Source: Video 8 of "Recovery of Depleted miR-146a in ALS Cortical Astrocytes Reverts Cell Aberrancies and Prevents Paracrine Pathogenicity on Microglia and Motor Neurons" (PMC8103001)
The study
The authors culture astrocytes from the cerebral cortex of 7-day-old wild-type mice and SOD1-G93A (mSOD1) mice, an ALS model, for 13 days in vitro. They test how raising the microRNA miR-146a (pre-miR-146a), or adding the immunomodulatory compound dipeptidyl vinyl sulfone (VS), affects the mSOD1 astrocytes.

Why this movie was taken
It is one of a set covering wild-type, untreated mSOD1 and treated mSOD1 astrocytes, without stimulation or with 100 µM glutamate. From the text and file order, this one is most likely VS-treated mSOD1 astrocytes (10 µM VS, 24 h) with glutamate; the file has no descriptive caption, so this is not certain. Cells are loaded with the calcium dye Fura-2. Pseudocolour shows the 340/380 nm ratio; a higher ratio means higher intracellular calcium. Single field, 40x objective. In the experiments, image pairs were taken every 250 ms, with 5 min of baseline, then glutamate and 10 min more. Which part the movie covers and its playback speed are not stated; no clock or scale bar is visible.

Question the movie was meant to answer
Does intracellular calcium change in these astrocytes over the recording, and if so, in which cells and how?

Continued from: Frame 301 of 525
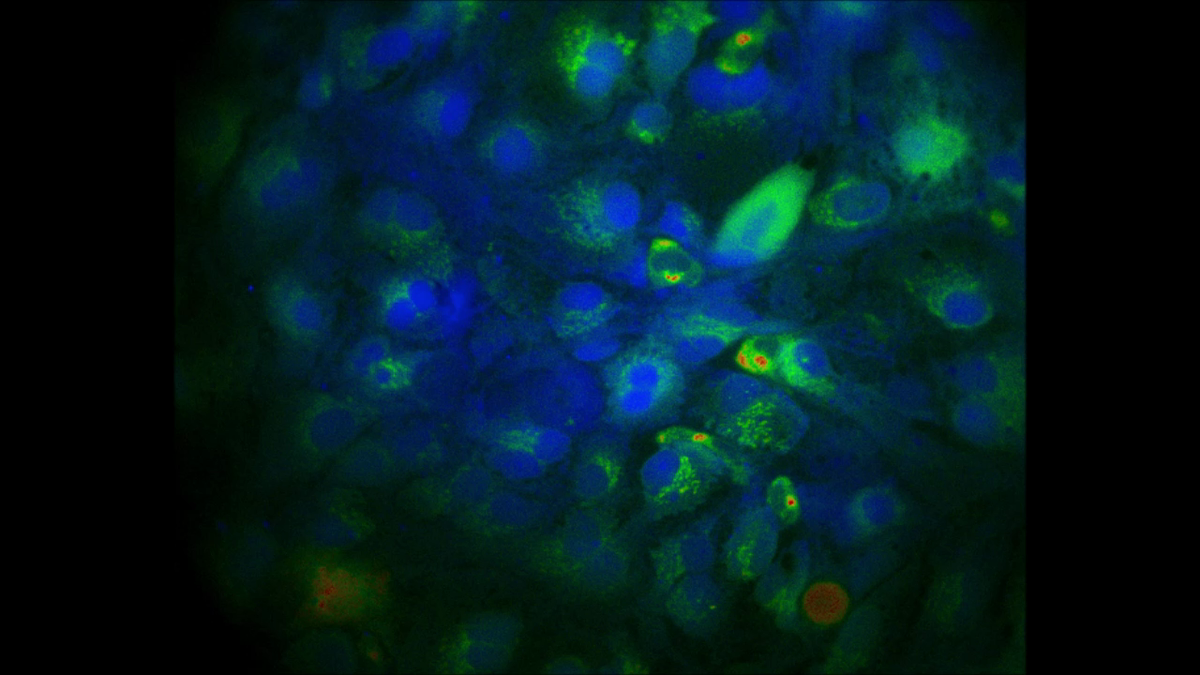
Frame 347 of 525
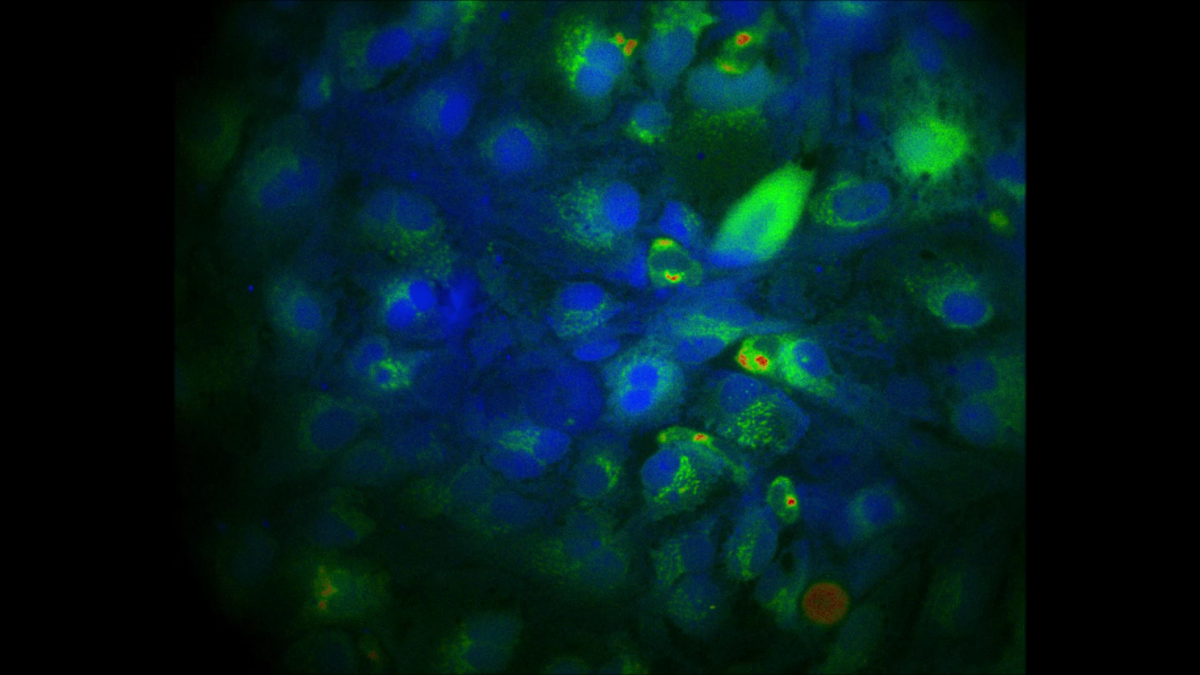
Several astrocytes in the upper part of the sheet now carry raised calcium together. The spindle-shaped cell keeps clearing until about frame 330, its nucleus standing out again as lower, then fires strongly at frame 346, with the outer end and flank highest once more. The upper-right astrocyte, still elevated, dips and spikes again in the same picture.

The binucleate cell near the top joins more gradually: its nuclear region and the wide cytoplasm below creep up from about frame 316 and are well raised now. This is its second slow rise. The high-ratio spot beside the two-nucleus granular cell to its left also returns abruptly, perhaps a local rise in a small process, though organelle movement or focus could mimic it.

The granular cell beside the spindle cell has its own event in between. Its nucleus and cytoplasm, together with a faint rounded cell just below the spindle cell, rise at frame 316 and fall back by now, while the spindle cell is at a low point. The two rise in step, so they may be coupled or parts of one overlapping cell.

The overlap near frame 346 could reflect shared ATP or glutamate, or coupling, but the binucleate cell's earlier start makes chance coincidence of oscillators at least as likely. Much of the sheet stays quiet.

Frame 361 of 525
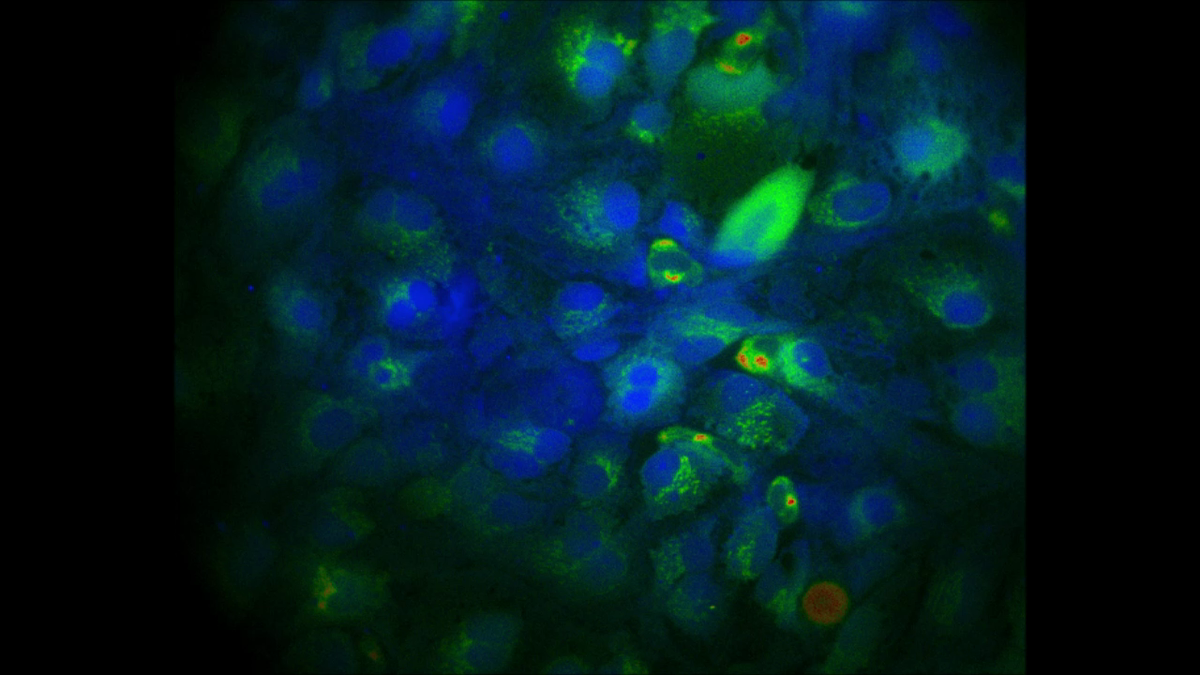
The upper-right astrocyte drops between one picture and the next, while the other raised cells do not follow. Its Fura-2 ratio falls at frame 361 across the perinuclear cytoplasm, surrounding lamella and nucleus, which again stands out as low, to below the level held between its earlier spikes. A cell-wide fall suggests that release or entry shut off, probably through IP3 receptor closure, leaving SERCA and plasma-membrane pumps to clear the calcium; how fast it fell is hidden between pictures.

The spindle-shaped cell instead holds its peak with no clear decline, so its source still matches its pumps. The binucleate cell near the top climbs further over its nuclear region and the wide cytoplasm below. The very high-ratio spot beside the two-nucleus granular cell to its left falls back, favouring a brief local event, though focus or organelle movement remains possible. A dim granular cell farther left on the top edge continues a modest rise.

The clustered rise thus breaks up into different time courses: even if a shared trigger started it, each cell seems to set its own recovery. The granular cell beside the spindle cell is back at rest, and most of the lower sheet stays quiet.

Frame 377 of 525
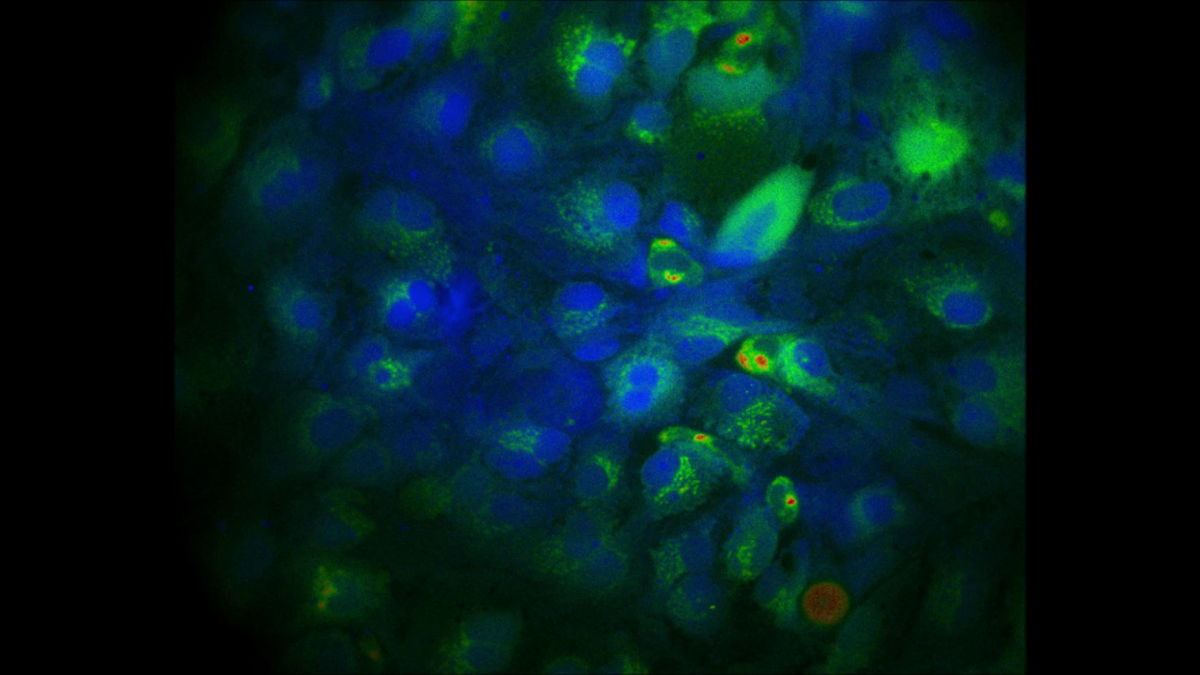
The upper-right astrocyte fires a strong new calcium rise one picture after its deep fall, so that fall was a brief reset within an oscillation, not the end of its activity. Its Fura-2 ratio jumps through the perinuclear cytoplasm and more weakly through the broad lamella. The nuclear region rises so far that it no longer stands out, as expected if calcium enters through nuclear pores, though cytoplasm above it may add signal. A cell-wide return this soon suggests that IP3 receptors recovered quickly and SERCA had refilled the ER enough for another release; renewed entry could contribute.

Two cells on the top edge fire in the same picture. The one cut off above the binucleate cell goes from rest to its highest ratio so far, its third event, about 135 frames after the second. The dim granular cell farther left also reaches its highest level, brightening through its cytoplasm. With the binucleate cell still holding its peak between them, three neighbouring top cells are now raised together; local ATP release or coupling could do this, but so could chance overlap.

The spindle-shaped cell now begins clearing: its outer end, flank and nucleus fall but stay well above the start. The granular cell beside it stays unchanged, and most of the lower sheet is quiet.

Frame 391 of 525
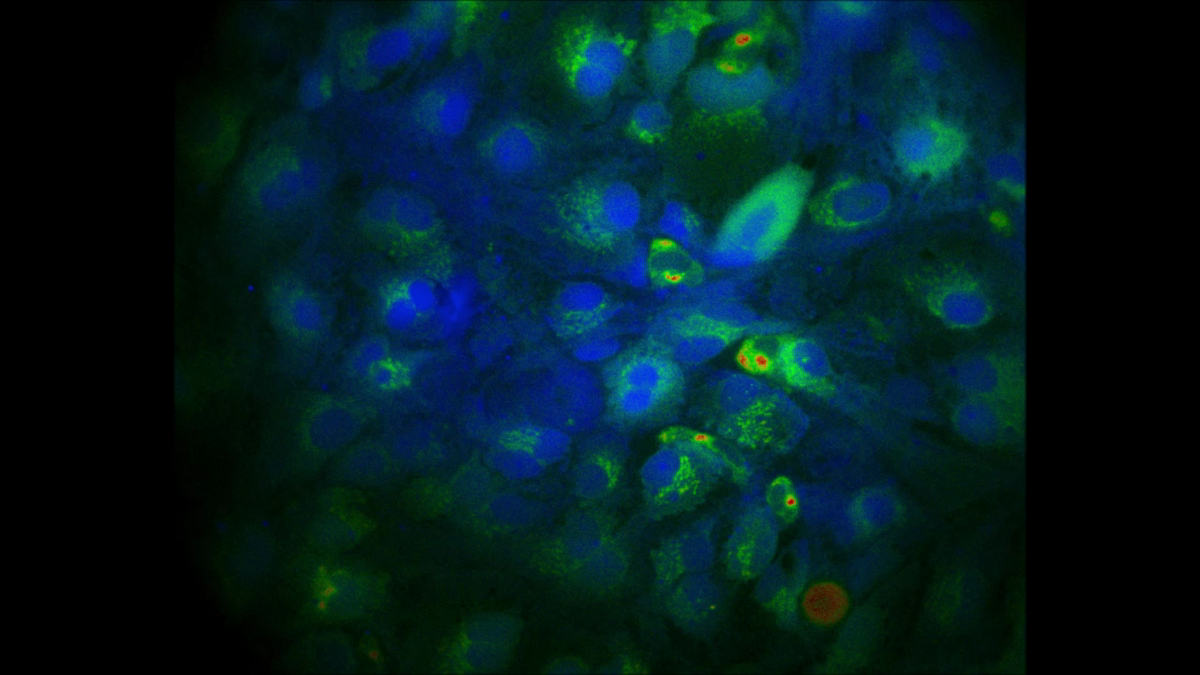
The upper-right astrocyte clears its strong calcium rise within one picture, so this event is a short spike like its others since frame 226, unlike its long first plateau. By the current frame its Fura-2 ratio has dropped across the lamella and nucleus, which stands out as low again, while a crescent of cytoplasm beside it stays raised. Release has probably stopped as IP3 receptors closed, letting SERCA and plasma-membrane pumps catch up; nuclear calcium would then drain out through the pores. The crescent may hold residual cytosolic calcium, or Fura-2 in ER and other organelles that the peak had masked.

The raised cells along the top all decline with it. The binucleate cell falls over its nuclear region and cytoplasm, and both top-edge cells that fired at frame 376 come down, though all three are still well above rest. The spindle-shaped cell falls more slowly. All five are recovering, but to different extents, which fits separate balances of release, entry and pumping even if a shared signal had helped to raise some of them.

In the opposite direction, the dim cell just above the lower-left one is rising for a second time. The granular cell between the two main oscillators and most of the lower sheet remain quiet.

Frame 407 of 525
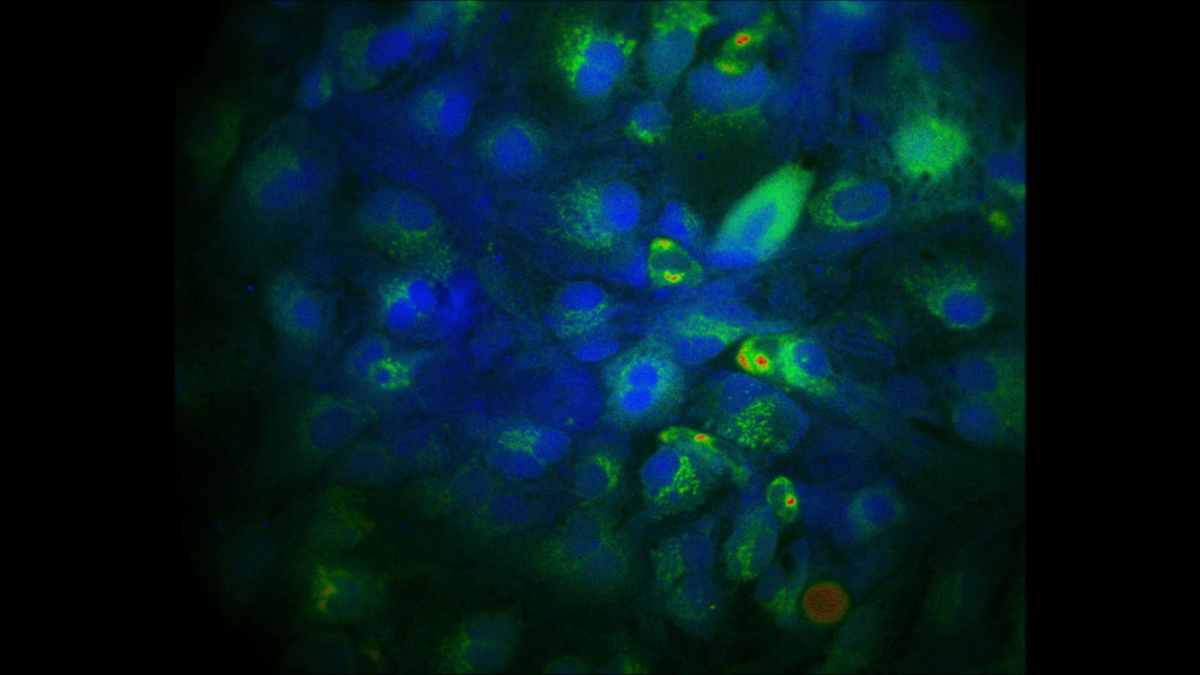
The upper-right astrocyte and the spindle-shaped cell both raise calcium again over this interval, while the raised cells along the top keep recovering. In the upper-right astrocyte the Fura-2 ratio climbs through the perinuclear cytoplasm and broad lamella, and most steeply over the nucleus, which nearly merges with the crescent beside it. Another cell-wide rise so soon after the last spike fits repeated IP3-receptor release from an ER that SERCA keeps refilling, with renewed entry possible. The spindle-shaped cell reverses its slow fall, its outer end leading yet again with the flank rising only slightly, which strengthens the case for a favoured release or entry site there.

The binucleate cell's nuclear region has lost most of its rise, though it is not yet at its lowest level. The two top-edge cells that fired near frame 376 have fallen even further. Whatever drives the two main oscillators therefore does not restart these neighbours. A shared local trigger remains possible, but oscillators of different pace would also sometimes coincide. The granular cell between the two is quiet, and the dim cell just above the lower-left one stays raised on its own schedule.

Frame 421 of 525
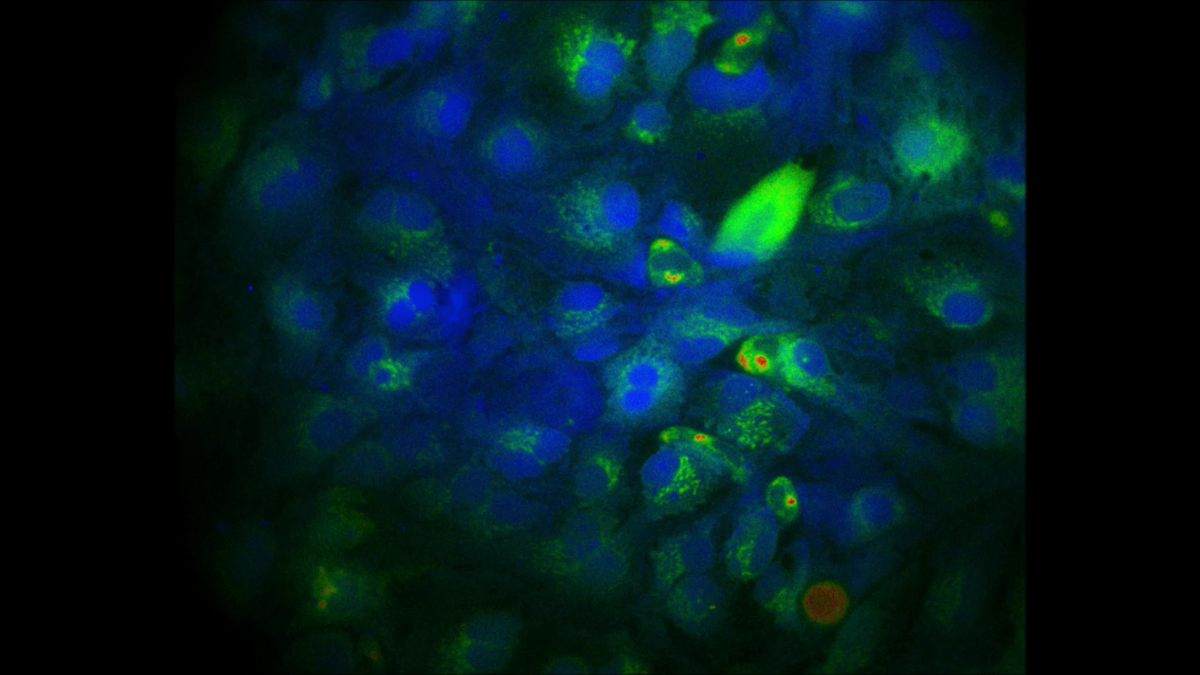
The spindle-shaped cell turns its renewed climb into a strong calcium rise, while the upper-right astrocyte is already recovering. The Fura-2 ratio in the spindle cell jumps across nearly the whole cytoplasm, still highest toward the outer end and adjoining flank. Its nuclear region rises clearly too but lags behind, probably as calcium enters through the pores. Firing this strongly from an already raised baseline suggests that SERCA or renewed entry keeps enough calcium available for release.

The opposite end stays low behind a sharp edge even now. Free calcium should blur such a border within one cell, so that patch more likely belongs to an overlapping neighbour, probably its nucleus; the bias toward the outer end remains, but is weaker evidence for a polarised source.

The upper-right astrocyte's nucleus falls and stands out again beside its raised crescent, a short spike like the last. The binucleate cell's nuclear region drops further toward rest. The granular cell between the oscillators and most of the sheet stay quiet, so the brief overlap near frame 407 did not become a shared response.

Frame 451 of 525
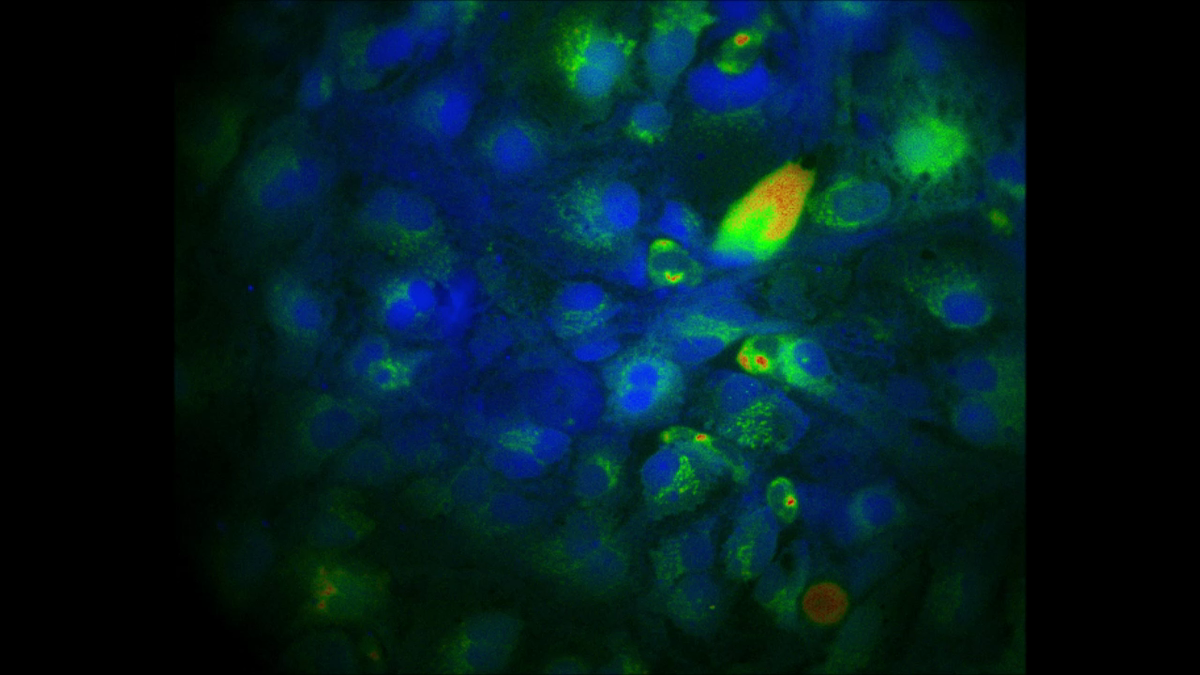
The spindle-shaped cell pushes its calcium rise much higher and holds it. Its Fura-2 ratio climbs steeply by frame 436, then rises further at the outer end and flank by the current frame. Release or renewed entry thus still matches or exceeds SERCA and plasma-membrane pumping. The nucleus also rises but remains lower, which fits delayed exchange through its pores, though Fura-2 can behave differently in nucleoplasm. The low patch at the opposite end persists, still favouring an overlapping neighbour.

The upper-right astrocyte stays low between spikes through the picture at frame 436, then fires again across its perinuclear cytoplasm and nucleus, consistent with an IP3-receptor release cycle.

The granular cell between the two main oscillators is rising as well, over its nucleus and in its granular cytoplasm, and the faint rounded cell just below the spindle cell rises with it. This pair rose once before, near frame 316, when the spindle cell was at a low point, so the present overlap does not by itself show that the spindle cell drives it. The two-nucleus granular cell farther left at the top edge also shows a modest, progressive rise over its nuclei and lamella, whereas the binucleate cell beside it remains low. A shared diffusible stimulus is possible, but separate oscillators explain the staggered onsets equally well.

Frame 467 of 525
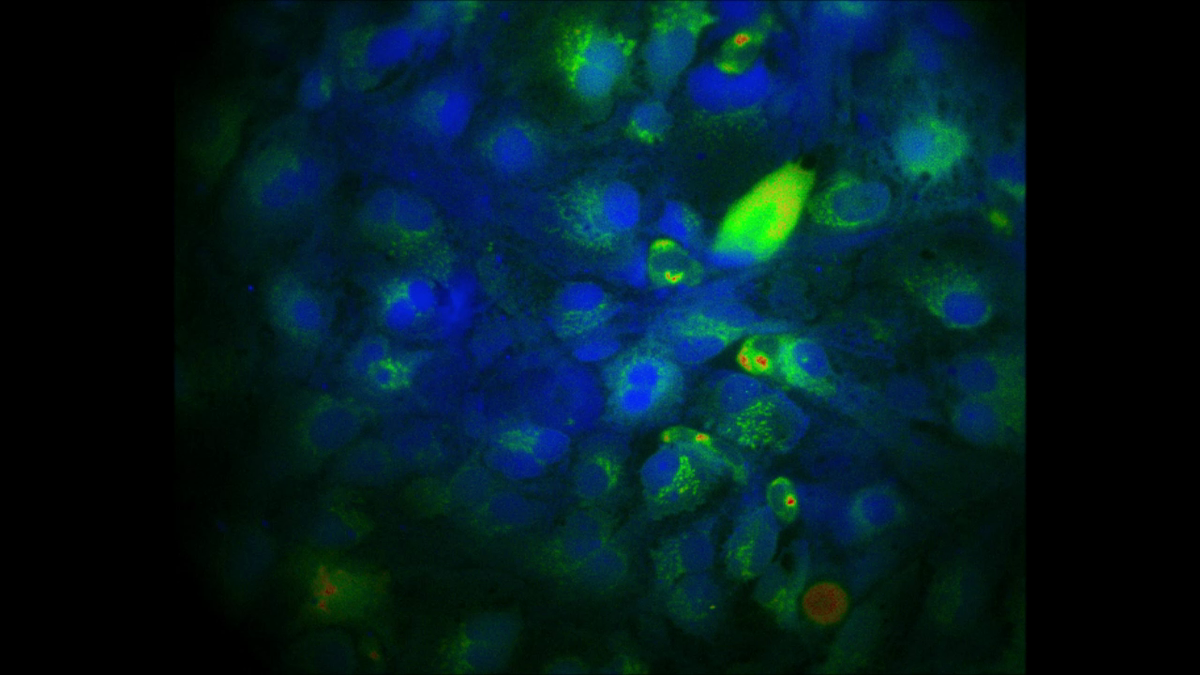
The spindle-shaped cell passes the highest calcium level it has reached and begins clearing it, while the upper-right astrocyte ends another short spike. In the spindle cell the Fura-2 ratio drops most where it had been highest, at the outer end and flank, whereas the nuclear region changes little, so the two come closer together. That is expected if SERCA and plasma-membrane pumps draw down the cytosol once release or entry weakens, with nuclear calcium following later through the pores; diffusion away from a favoured source would add to the levelling. The cell remains far above its starting level, so some entry or release probably persists.

The upper-right astrocyte falls further toward its between-spike level: its nucleus again stands out as lower beside the raised crescent, as after its earlier spikes, which fits a repeating release-and-clearance cycle.

The granular cell between them and the faint rounded cell below the spindle cell begin to ease from their shared rise, so three adjoining cells now decline together, though each had risen at its own time. The two-nucleus cell at the top edge keeps its modest elevation and the binucleate cell beside it stays low. The dim lower-left cell is climbing step by step once more. Most of the remaining sheet is quiet.

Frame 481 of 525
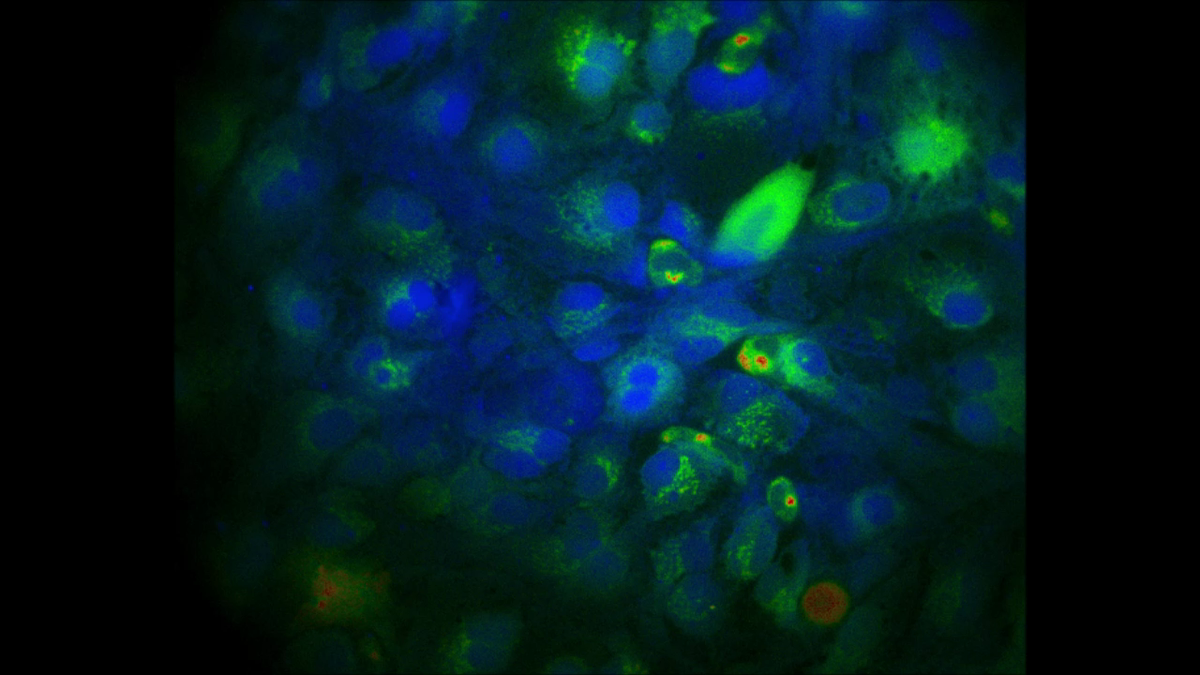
The two main oscillators swap direction once more: the spindle-shaped cell clears much of its record peak while the upper-right astrocyte fires again. In the spindle cell the highest Fura-2 ratios at the outer end and flank are gone, leaving a more even, still strongly raised cytoplasm. Its nucleus, which barely changed in the first part of the recovery, has now dropped clearly and stands out as lower. This supports a delayed loss of nuclear calcium through the pores while SERCA and plasma-membrane pumps draw down the cytosol, though less signal from overlying cytoplasm would contribute.

The upper-right astrocyte's ratio rises through its perinuclear cytoplasm and broad lamella, and its nucleus nearly merges with the crescent beside it. Another cell-wide return fits repeated IP3-receptor release from a refilled ER, with entry possible.

The granular cell between them falls back near its resting ratio over the nucleus, so it recovers with the spindle cell and not with the upper-right astrocyte. The dim lower-left cell peaks for a third time, again 180 frames after its last peak, a strikingly regular period. A small cell below the two-nucleus cell at the top edge starts to rise, as does the dim elongated cell in the lower half. The binucleate cell remains low.

